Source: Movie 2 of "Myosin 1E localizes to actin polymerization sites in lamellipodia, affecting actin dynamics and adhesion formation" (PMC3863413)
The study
The authors express fluorescent Myosin 1 motor proteins, full-length or truncated, in cultured cells, and ask where these proteins go in lamellipodia (thin, actin-based sheets at the cell edge) and whether they affect edge movement and adhesion to the substrate. Myosin 1E is a long-tailed, membrane-binding motor that moves along actin.

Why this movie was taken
To compare the distributions of Myosin 1E and actin near the cell's lower surface. Mouse embryonic fibroblasts (RPTPα+/+) spreading on fibronectin-coated glass co-express mApple-Myosin 1E (red, left panel, "Myo1E") and EGFP-LifeAct, which labels filamentous actin (green, right panel, "Lifeact"). Both panels show the same lamellipodial region by TIRF, which lights only a thin layer next to the glass, with a 100× objective. The printed clock runs from 0 to 72 sec over 73 frames, about 1 s per frame; the caption instead gives 30 frames per minute. Scale bar 2 µm.

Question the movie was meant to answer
Where and when do Myosin 1E and filamentous actin appear in the lamellipodium near the substrate, and how do their distributions compare over time?

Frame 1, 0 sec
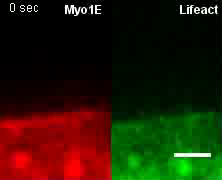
A spreading fibroblast pushes out its lamellipodium by polymerising branched actin, typically nucleated by Arp2/3, against the front membrane, while the older network flows rearward and is dismantled or reorganised. Integrins bound to fibronectin can couple that network to the glass, so polymerisation becomes protrusion rather than slippage. Myosin 1E could link the two sides of this machine: its motor head binds actin and its tail binds membrane lipids, with the long tail also offering protein-interaction sites. The experiment asks whether Myosin 1E simply follows filamentous actin, reported by LifeAct, or gathers at particular places and moments as the edge moves.

At the start, the lamellipodium already lies close to the substrate, with both proteins filling it up to nearly the same boundary. Myosin 1E is modestly enriched in a thin, uneven rim along part of the edge, where LifeAct shows no comparably distinct band, so membrane binding probably helps place it there. Some 2–3 µm behind the edge, two Myosin 1E foci coincide with LifeAct foci; these could be actin-rich adhesive or endocytic structures, or spots where the ventral membrane sits closer to the glass and TIRF excites both labels more strongly. One frame cannot show whether the edge is advancing, and coarse compression limits finer comparison.

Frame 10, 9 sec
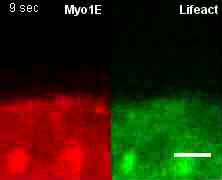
The lamellipodium is now clearly protruding: its edge advances fairly steadily by about 0.8 µm in 9 s, roughly 5 µm/min by the printed clock. Actin assembly at the front membrane is probably outpacing rearward flow, although flow itself cannot be followed here. LifeAct extends into the new territory along with Myosin 1E, so neither protein shows a resolvable lead.

Myosin 1E keeps its thin, patchy rim at the moving front, while LifeAct stays broadly spread with no matching band. The rim is therefore renewed or carried forward with the membrane rather than left behind on older actin, which fits tail-mediated membrane binding but does not prove it.

The two shared foci stay nearly fixed to the glass as the edge moves away, so they are probably anchored structures rather than pieces of flowing network. One gains LifeAct signal and the Myosin 1E patches broaden, suggesting local accumulation, though closer membrane–glass contact could brighten both labels too.

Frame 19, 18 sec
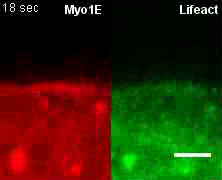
The lamellipodium keeps protruding along most of its front, by about 0.7–0.9 µm in 9 s, but one flank stalls and then recovers abruptly. Both labels dim there from about 10 s and its edge gains almost nothing until 15 s, then jumps about 0.6 µm by 18 s. A slightly lifted part of the sheet probably settled back onto the glass, though assembly may also have restarted.

Meanwhile a LifeAct-rich zone behind the front shifts about 1.2 µm toward the cell body, near 0.1 µm/s by the printed clock, and leaves a dimmer zone behind the edge. The actin network is probably flowing rearward, although a lifted zone spreading backward could look similar. The foci stay fixed meanwhile, so they resist this drift.

Myosin 1E's rim fades over much of the front around 12–15 s and returns by 18 s as a more continuous band, so recruitment from a mobile pool seems likelier than simple carriage with the membrane. A Myosin 1E focus distinct by 9 s beside the stalled flank gains faint LifeAct only at about 12–14 s; another, seen from 14–15 s, has no clear LifeAct partner. Myosin 1E may mark these sites first, although weak LifeAct could escape detection. One older shared focus shrinks in both channels while the other persists.

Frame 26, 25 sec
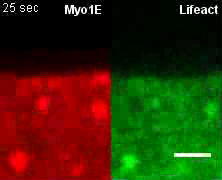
The lamellipodium keeps advancing over glass-anchored sites, and Myosin 1E builds up at two of them. The edge gains roughly 0.3–0.7 µm in 7 s, most beside the larger young focus. That focus strengthens in both channels from about 23 s. The smaller one, previously without a clear actin partner, brightens in Myosin 1E at 23–24 s, with a faint LifeAct spot distinguishable only by 24–25 s, about 10 s after Myosin 1E first marked it. This supports Myosin 1E marking sites before much actin accumulates, though LifeAct's weaker contrast could create part of the delay. Both foci stay put as the front moves on, so they could be adhesive or endocytic sites; neither label can tell which.

The Myosin 1E rim is strongest at 19–23 s, about 40% brighter than the sheet behind its middle stretch. LifeAct gathers there too at 19–22 s, but only about 15% above the sheet behind, so Myosin 1E is concentrated at the front beyond what filamentous actin alone would give. The rim then breaks into patches, strongest where the edge leads, while LifeAct fills the dim zone behind the front and its weak band merges into it. The actin network is probably thickening there or settling closer to the glass.

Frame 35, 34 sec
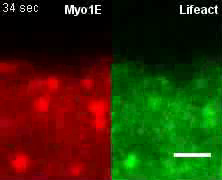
The lamellipodium stops advancing as one front. Both flanks move forward about 0.6 µm in 9 s, while the stretch between them stalls from about 28–30 s and dents inward in both channels. Either actin assembly there no longer outpaces rearward flow, so the edge pulls back, or the thin sheet is lifting out of the TIRF layer.

Myosin 1E loses its rim at the stalled stretch and concentrates into two small foci just behind it, distinct by 32–34 s. One sits where a rim patch lay at 25 s, so Myosin 1E probably builds up at sites the edge has already visited. LifeAct is only faint at both, again weaker than Myosin 1E. A Myosin 1E band reappears at one advancing flank.

The smaller young focus now has a clear LifeAct partner, strengthening the case for actin accumulating after Myosin 1E. The larger one lengthens rearward in both channels, as adhesions under tension do in other fibroblasts, though a second focus may have formed beside it.

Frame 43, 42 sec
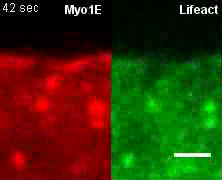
The lamellipodium resumes protruding along the stretch that had stalled. Its dent fills in both channels mainly between 35 and 38 s, faster than the steady advance seen earlier, so a lifted part of the sheet probably settled back into the TIRF layer, with renewed actin assembly also contributing. By 42 s the flanks have gained about 0.5 µm.

Myosin 1E appears at the recovering front by 37 s and sharpens into a rim by 41–42 s, interrupted by one dim gap. LifeAct again lacks a comparable band, strengthening the link between the Myosin 1E rim and edge advance, though not showing that it drives protrusion.

Of the two small foci left behind the dent, one persists with only faint LifeAct while the other fades, so a Myosin 1E site need not mature into an actin-rich one. The lengthened focus resolves into two spots in both channels, so a neighbouring second site now seems likelier than the tension-driven adhesion growth I suggested.

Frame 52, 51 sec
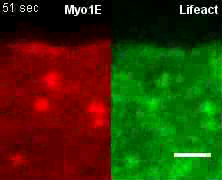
The lamellipodium keeps protruding and straightens: the stretch that had stalled gains about 0.7 µm in 9 s and the flanks about as much, so actin assembly now probably outpaces rearward flow along the whole front. Myosin 1E closes its gap into a nearly continuous rim at 44–48 s, about 40% above the sheet behind in the middle. By 50–51 s the rim is lost from both flanks and thinned over the middle, where it survives best. The flanks do not slow at once, so strong Myosin 1E enrichment is not needed from moment to moment.

LifeAct also gathers along the middle of the front at 45–51 s, but only by about 15%, in a weaker band than the Myosin 1E rim. Newly assembled actin, or a front lying flatter on the glass, could supply that part of the signal; Myosin 1E's greater enrichment needs something more, probably membrane binding.

The surviving focus behind the former dent strengthens in Myosin 1E by 46 s. Its LifeAct spot, already faintly present before the dent filled, dims at the site's first weakening and returns from about 41–44 s, so here the two proteins rise nearly together rather than in a clear order. Its neighbour disappears. The old rear focus weakens in both channels, suggesting disassembly or local lifting.

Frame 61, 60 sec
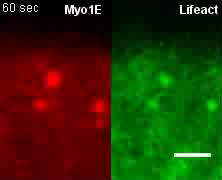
The lamellipodium stops protruding as a crisp sheet and its front loosens from the glass. One flank gives way first, from about 54 s, and by 60 s the visible edge has receded by roughly 0.5–0.8 µm along the whole front as it blurs in both channels. Meanwhile a LifeAct-rich zone behind the flank that failed first drifts about 1 µm toward the cell body, again near 0.1 µm/s by the printed clock, while the nearby foci stay fixed. Rearward actin flow that is no longer balanced by assembly could therefore pull the edge back, and the gradual fading at the front also fits the sheet lifting out of the TIRF layer; both may be happening. Compression softens the last frame, so its extra blur should not be read as biology.

Myosin 1E's rim, last strong over the middle, is nearly gone by 54–55 s, just as the front begins to fail. Rim loss and failure thus coincide within a few seconds, which cannot show that one causes the other.

The focus behind the former dent stays rich in Myosin 1E and its LifeAct spot strengthens. The focus behind it loses some Myosin 1E, and the oldest rear focus dwindles to a faint remnant, suggesting disassembly.

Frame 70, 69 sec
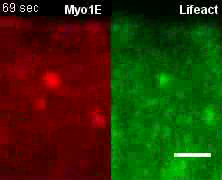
The lamellipodium regains close contact with the glass ahead of its former front. One flank lights up at about 64–65 s, the other at 65–66 s and the middle at 67–69 s. The edge appears to jump about 1.5 µm within seconds, but it lies only about 0.6–0.9 µm beyond the farthest front seen at 54–55 s, a gain that modest protrusion over those 14 s could supply. A sheet that kept extending while lifted has therefore probably touched down. The dim zone behind the new front in both channels fits a sheet arched above the substrate, although sparse actin could contribute.

Myosin 1E returns at this front as a patchy band, including the middle, where LifeAct is weak. On the first flank LifeAct appears faintly by 63–64 s, about a second before distinct Myosin 1E.

The focus behind the former dent keeps both proteins and stays fixed, while its neighbour's LifeAct spot fades to a faint trace over dim Myosin 1E. In the paired foci, the front member slides rearward by about 0.5 µm from 62 to 69 s in both channels and merges with the fading site behind it. This anchored structure is probably slipping on the glass as rearward flow or tension pulls on it, while neighbouring foci hold.

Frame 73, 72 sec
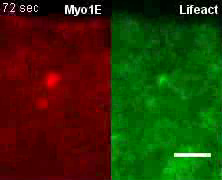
The lamellipodium keeps its regained contact with the glass and creeps forward by about 0.3 µm in 3 s, so the earlier jump gives way to ordinary protrusion. Myosin 1E tightens from patches into a thin, nearly continuous rim at the front by 71–72 s. LifeAct reaches the middle of the edge too but again forms no matching band, while the dim zone behind it partly fills, probably as the sheet settles or its actin thickens.

The focus that had slid rearward is lost: Myosin 1E drops abruptly by 70 s, while LifeAct dims then and becomes diffuse by 71–72 s, still drifting toward the cell body. Slipping is thus followed by disassembly, as if the site had lost its hold on the glass. Myosin 1E may leave before actin disperses, although compression could exaggerate that suddenness.

The focus behind the former dent keeps both proteins, with its LifeAct spot somewhat smaller. Its neighbour keeps dim Myosin 1E and a faint LifeAct spot, so its actin may fluctuate rather than disappear.

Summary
A spreading fibroblast extends its lamellipodium when actin assembly at the front membrane outpaces rearward flow and adhesions hold the network to fibronectin. Here the edge gained about 5 µm in 72 s by the printed clock; other movies of the same set run at 2 s per frame, as this caption says, so the true times may be double and all speeds half. Protrusion failed three times: at one flank at 10–15 s, in the middle at 28–34 s, and along the whole front from 54 s. Each time the front dimmed in both channels and then returned quickly farther out, last at 64–69 s, so it probably lifted off the glass and touched down. Around the first and last failures a LifeAct-rich zone moved rearward at about 0.1 µm/s, probably actin flow.

Myosin 1E, which can bind both membrane and actin, gathered at the front between failures and was lost around each. Both proteins also shared foci that mostly stayed fixed as the edge passed. The oldest faded out by about 66 s, and one of a later pair slid about 0.5 µm rearward at 62–69 s before it was lost; two others persisted.

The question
Myosin 1E and filamentous actin share the lamellipodium and most foci but are distributed differently. Myosin 1E forms a rim at the front (0–9, 18–25, 41–50 and 70–72 s), about 40% above the sheet behind in its middle stretch when strongest. LifeAct forms only a weak front band, about 15%, at 19–22 and 45–51 s, and otherwise none. Both front signals rise and fall together, so distance from the glass contributes to the cycle, but cannot alone explain Myosin 1E's greater enrichment. At new foci Myosin 1E became visible about 3–10 s before LifeAct at two sites, but nearly together with it at others. The movie answers where clearly, but when only partly: labels differ in contrast, Myosin 1E dims overall, perhaps by bleaching, compression is heavy, and only one region is shown.

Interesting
1. The Myosin 1E rim may follow a cycle of protrusion and failure. Rim peaks near 3, 21 and 45 s alternate with losses near 13, 33 and 61 s. Spreading fibroblasts elsewhere show contractions with a period of about 18 s [PMC2581916]. Moderate confidence in the cycle, low in myosin II as its cause; inhibit myosin II and combine TIRF with interference reflection and a membrane marker.

2. The foci are probably adhesive sites rather than ordinary endocytic ones. In the authors' companion movies Myosin 1E foci match β3-integrin but not clearly paxillin, and bursts of Myosin 1E at endocytic sites in stem cells last about 8 s [PMC12956820], against 30–60 s here. Moderate confidence; image clathrin or dynamin with integrin.

3. Myosin 1E may sometimes precede actin. It slightly leads actin at the front of phagocytic cups [PMC6425032], but the delay here was inconsistent between sites. Low confidence; swap fluorophores, align many foci in time and use tail or motor mutants.

